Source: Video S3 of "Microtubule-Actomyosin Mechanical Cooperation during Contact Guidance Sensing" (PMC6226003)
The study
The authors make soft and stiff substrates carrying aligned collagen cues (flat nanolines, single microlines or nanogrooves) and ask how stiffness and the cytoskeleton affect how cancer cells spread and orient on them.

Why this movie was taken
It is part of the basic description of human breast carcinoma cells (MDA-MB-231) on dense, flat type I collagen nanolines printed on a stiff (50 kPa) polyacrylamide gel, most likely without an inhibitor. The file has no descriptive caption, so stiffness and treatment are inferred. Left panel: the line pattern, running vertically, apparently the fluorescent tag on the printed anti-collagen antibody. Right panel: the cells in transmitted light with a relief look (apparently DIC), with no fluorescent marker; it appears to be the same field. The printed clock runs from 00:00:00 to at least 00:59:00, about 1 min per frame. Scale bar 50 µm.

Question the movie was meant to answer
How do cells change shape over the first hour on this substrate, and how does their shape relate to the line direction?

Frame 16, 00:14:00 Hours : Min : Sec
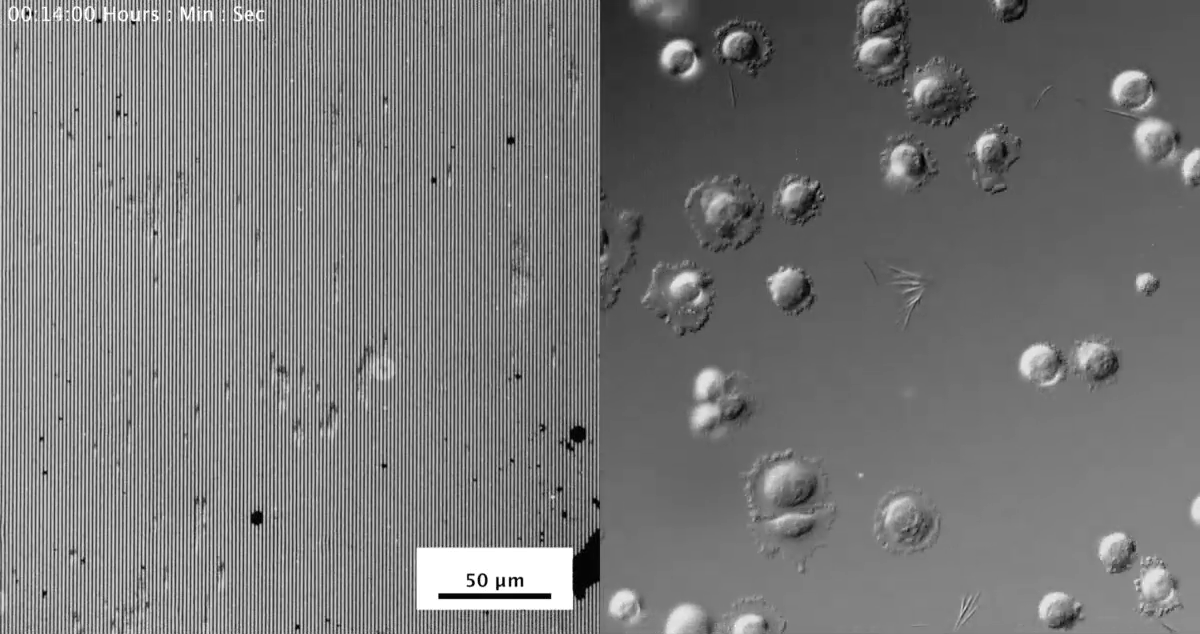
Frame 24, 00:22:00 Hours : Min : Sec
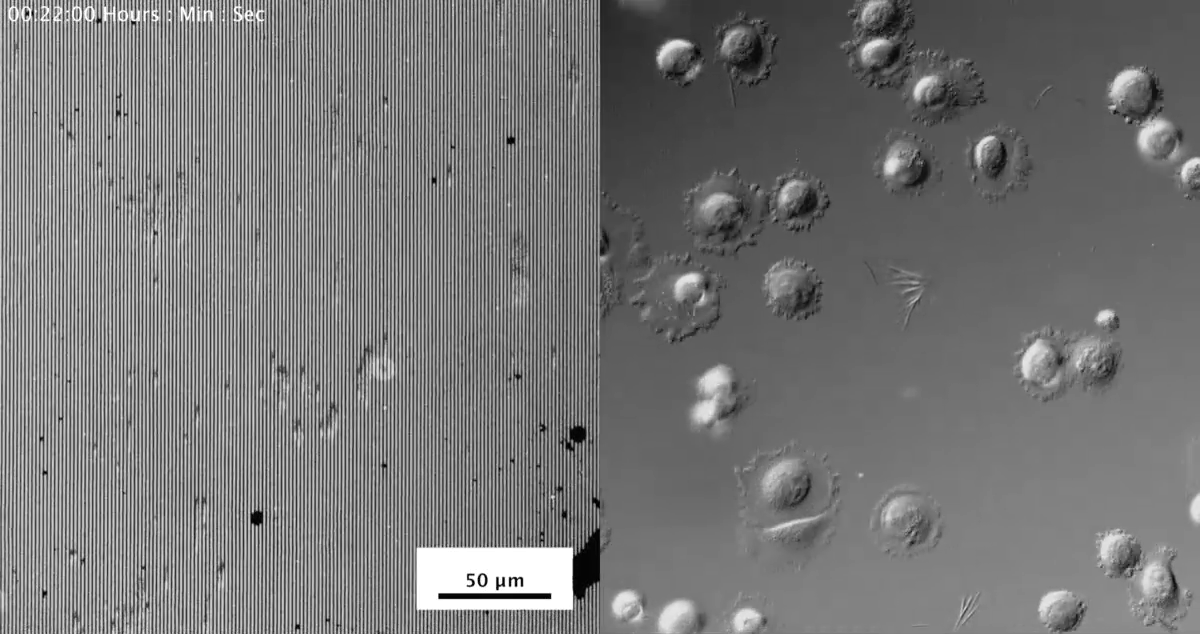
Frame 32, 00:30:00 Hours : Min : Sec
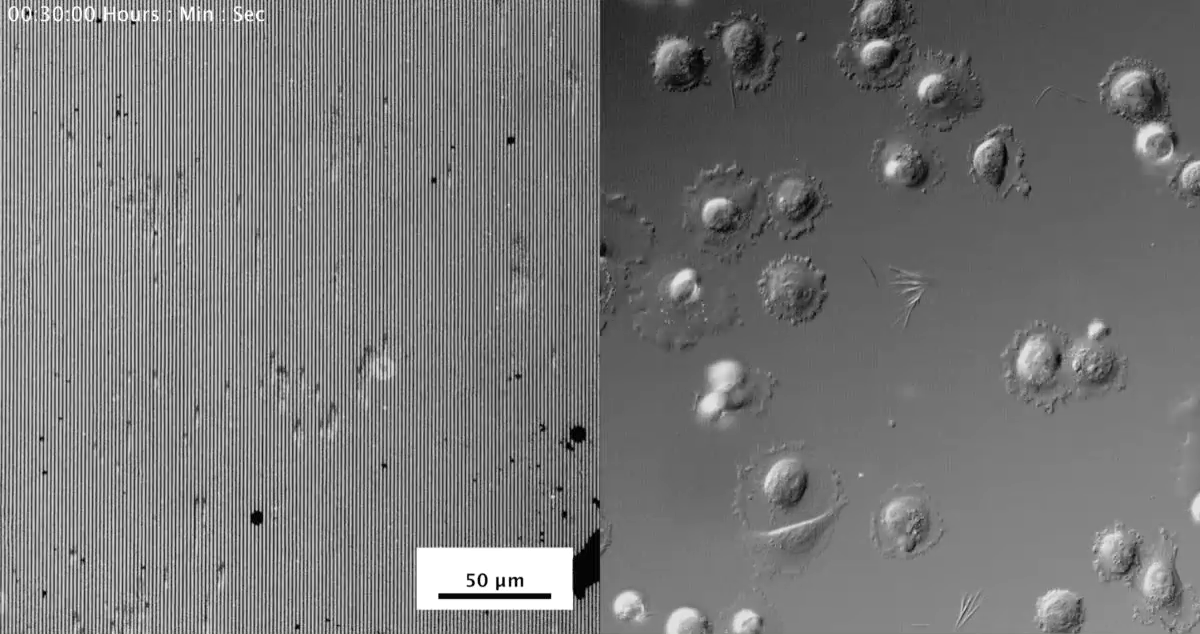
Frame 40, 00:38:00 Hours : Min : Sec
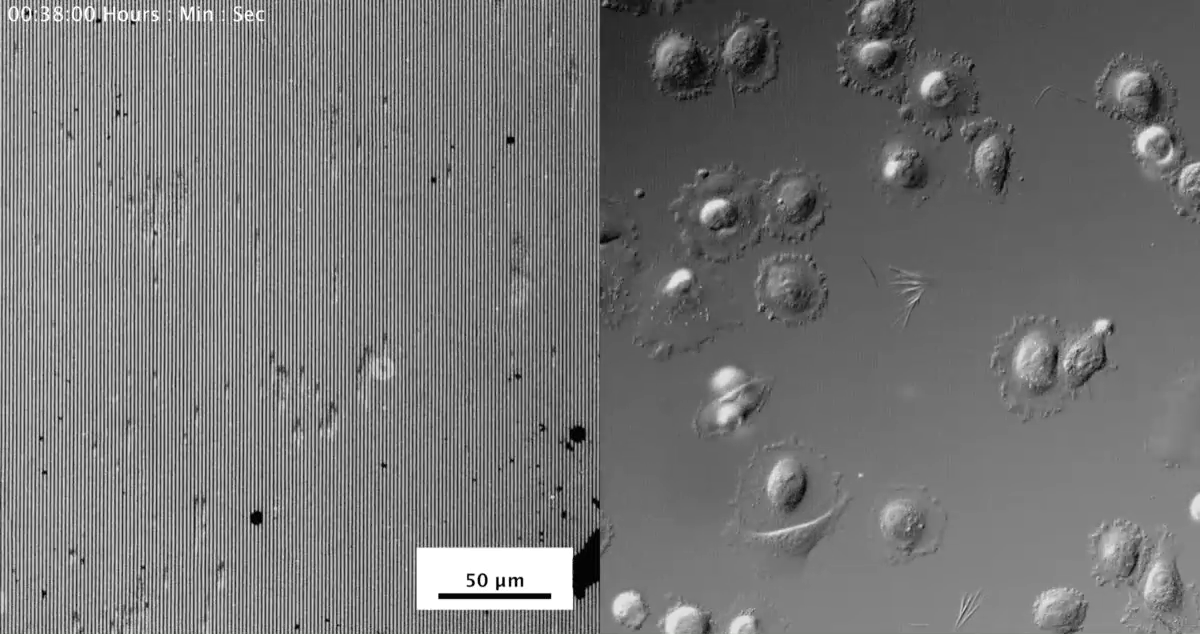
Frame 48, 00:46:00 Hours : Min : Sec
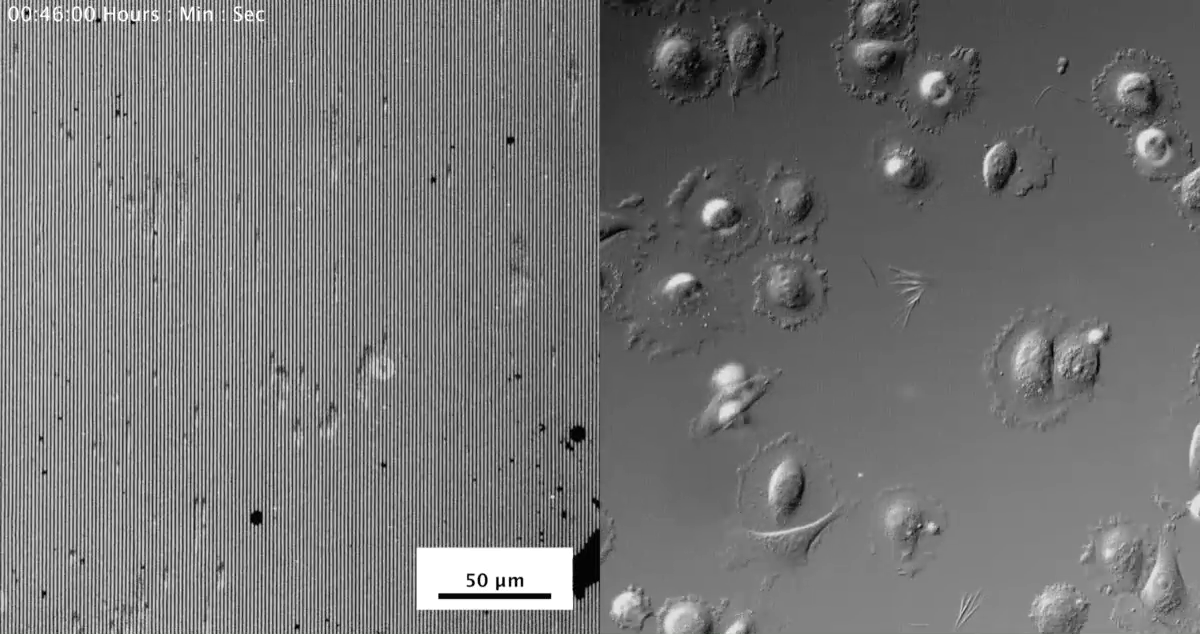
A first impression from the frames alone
Protrusion moves from site to site around a cell whose body axis stays along the lines. Seen: after about 20 min the body stays longer along the collagen lines. Its thin protrusions appear in turn as a tongue along the lines (15-19 min), a lateral and lower-right lobe (24-33 min), ragged lobes at the upper end (37-41 min), a wide right-hand fan (45-48 min), a lower lobe (50-54 min) and a left skirt (by 59 min). Each lasts some minutes and then retracts. Known: in other cells, microtubule loss raises Rho-driven contractility and can cause cortical shape oscillations and unstable protrusion sites. Inference: body alignment and protrusion siting may be controlled separately, and the hopping may be a signature of disturbed microtubules. The file does not state the treatment, and this is one cell.

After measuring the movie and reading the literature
One aligned cell throws lobes in successive directions
In 1 of 11 breast cancer cells followed while settling on collagen lines, the body lengthened along the lines while broad thin lobes pushed out and withdrew in turn below, to the right, and below left; the cause was not tested.

What could not be tested comes first. The file carries no treatment label and no marker for adhesions, actin or microtubules, and there is no second stiff-nanoline movie. The cause and any mechanism are therefore untested, and the claim concerns one cell: 1 of 11 viewed through time and 1 of 5 measured.

In that cell the events are real. It attaches late with balloon-like lobes, then pushes a tongue downward along the lines at frames 16-20. The dominant lobe moves from 275 degrees at frame 22 to 355 degrees by frames 26-28, reaching about 17 µm. A quieter spell follows, then a wide right-hand fan at frames 45-53, a lower-left lobe at 55-58, and a left skirt whose measured length is unreliable. Lobes do not strictly alternate: a ring of lamella surrounds the cell at frames 20-23, and three lobes coexist at 51-55.

By hand-drawn ellipses the body lengthens from aspect ratio 1.33 to 1.65 and stays within 15 degrees of the lines. It leans most around the right fan, so body and lobes are not shown to be independent.

My first comparison with neighbours clipped their outlines and overstated the contrast. Repeated without clipping, the target still changes most: its edge varies by 3.4 µm over time against 0.9-2.3 µm in four neighbours, and its shape correlation over 8 frames is 0.07 against 0.48-0.84. Outline variation differs less, 0.21 against 0.10-0.16, and at 3 frames two neighbours lose shape as fast. One of them, cell D, makes repeated bulges at a single lower site.

The microtubule proposal is disfavoured, not excluded. The paper cites Video S3 among its control results, and its nocodazole cells are mostly small and circular. The ordinary reading is anisotropic spreading with transient lamellipodia. Lamellipodia that come and go in all directions, mixed spreading modes, and side protrusions that retract on aligned fibres are all known. The authors also state that lamellipodia spread in many directions while actin and adhesions follow the lines, and Figures 1-3 show this in fixed cells.

What is left as new is only the time sequence in one cell. Testing it needs edge kymographs, a blinded body axis and adhesion markers in many isolated cells, with and without nocodazole.

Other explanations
1. Disturbed microtubules. About 5%. For: can destabilise protrusion sites. Against: control-text citation; paper's nocodazole cells are mostly small and circular; 10 of 11 viewed cells do not clearly hop, though a treatment could act unevenly, so this last point is weak. Not directly tested.

2. Unhealthy or late-attaching cell with bleb-like lobes. About 10%. For: balloon-like lobes at frames 8-14, smooth tongue at 18. Against: later lobes are flat and ruffled, and the body lengthens.

3. Neighbour or debris contact. About 8%, or a contributor. For: fan faces away from the upper-left neighbour; debris at 49-55. Against: the last lobes go left towards neighbours.

4. Measurement artefact. Under 3% for the lobes, which are visible by eye; larger for exact lengths, late left angles and body tilt.

5. A regular rotating wave. Low. For: sweep from 275 to 355 deg at frames 17-28. Against: no full turn, later jumps; autocorrelation 0.42 at 20 frames comes from reuse of the right side and from masks that included neighbours, and is not a period.

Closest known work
Nearest: PMC5662575 (opened, passages). HT-1080 cells on aligned fibres protrude in all directions while spreading; perpendicular protrusions retract as adhesions vanish. Differs: there protrusion then concentrates along fibres; here side lobes recur until about 50 min on flat printed lines.

PMC3914813 (opened, passages): transient lamellipodia in all directions, about 10 min cycles, some travelling round cells. Differs: no aligned cue, no body axis.

PMC6310885 (opened, passages): isotropic and anisotropic spreading, microtubule role. Differs: no lines; anisotropic cells extend several lamellae together.

PMC6226003 (source, opened): aligned actin and adhesions with multidirectional lamellipodia on this substrate, fixed cells.

PMC10724141 (not opened; abstract): Rac/Rho in protrusion-retraction cycles.

Left as new: only the time sequence in one cell with a nearly fixed body axis.

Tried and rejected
Automatic body axis: leaked or failed; hand ellipses used. First neighbour comparison: neighbours were clipped at small radii, which favoured my reading; replaced by a check. Its asymmetry vector missed the downward tongue at frames 17-22 (0.2-0.9 µm, no downward direction) and pointed right at 24-36, so it only partly supports the sequence. Microtubule loss as cause: disfavoured, not tested. Rotating wave: no full turn. Searches for hopping under nocodazole found nothing closer. A check failed on a missing module.

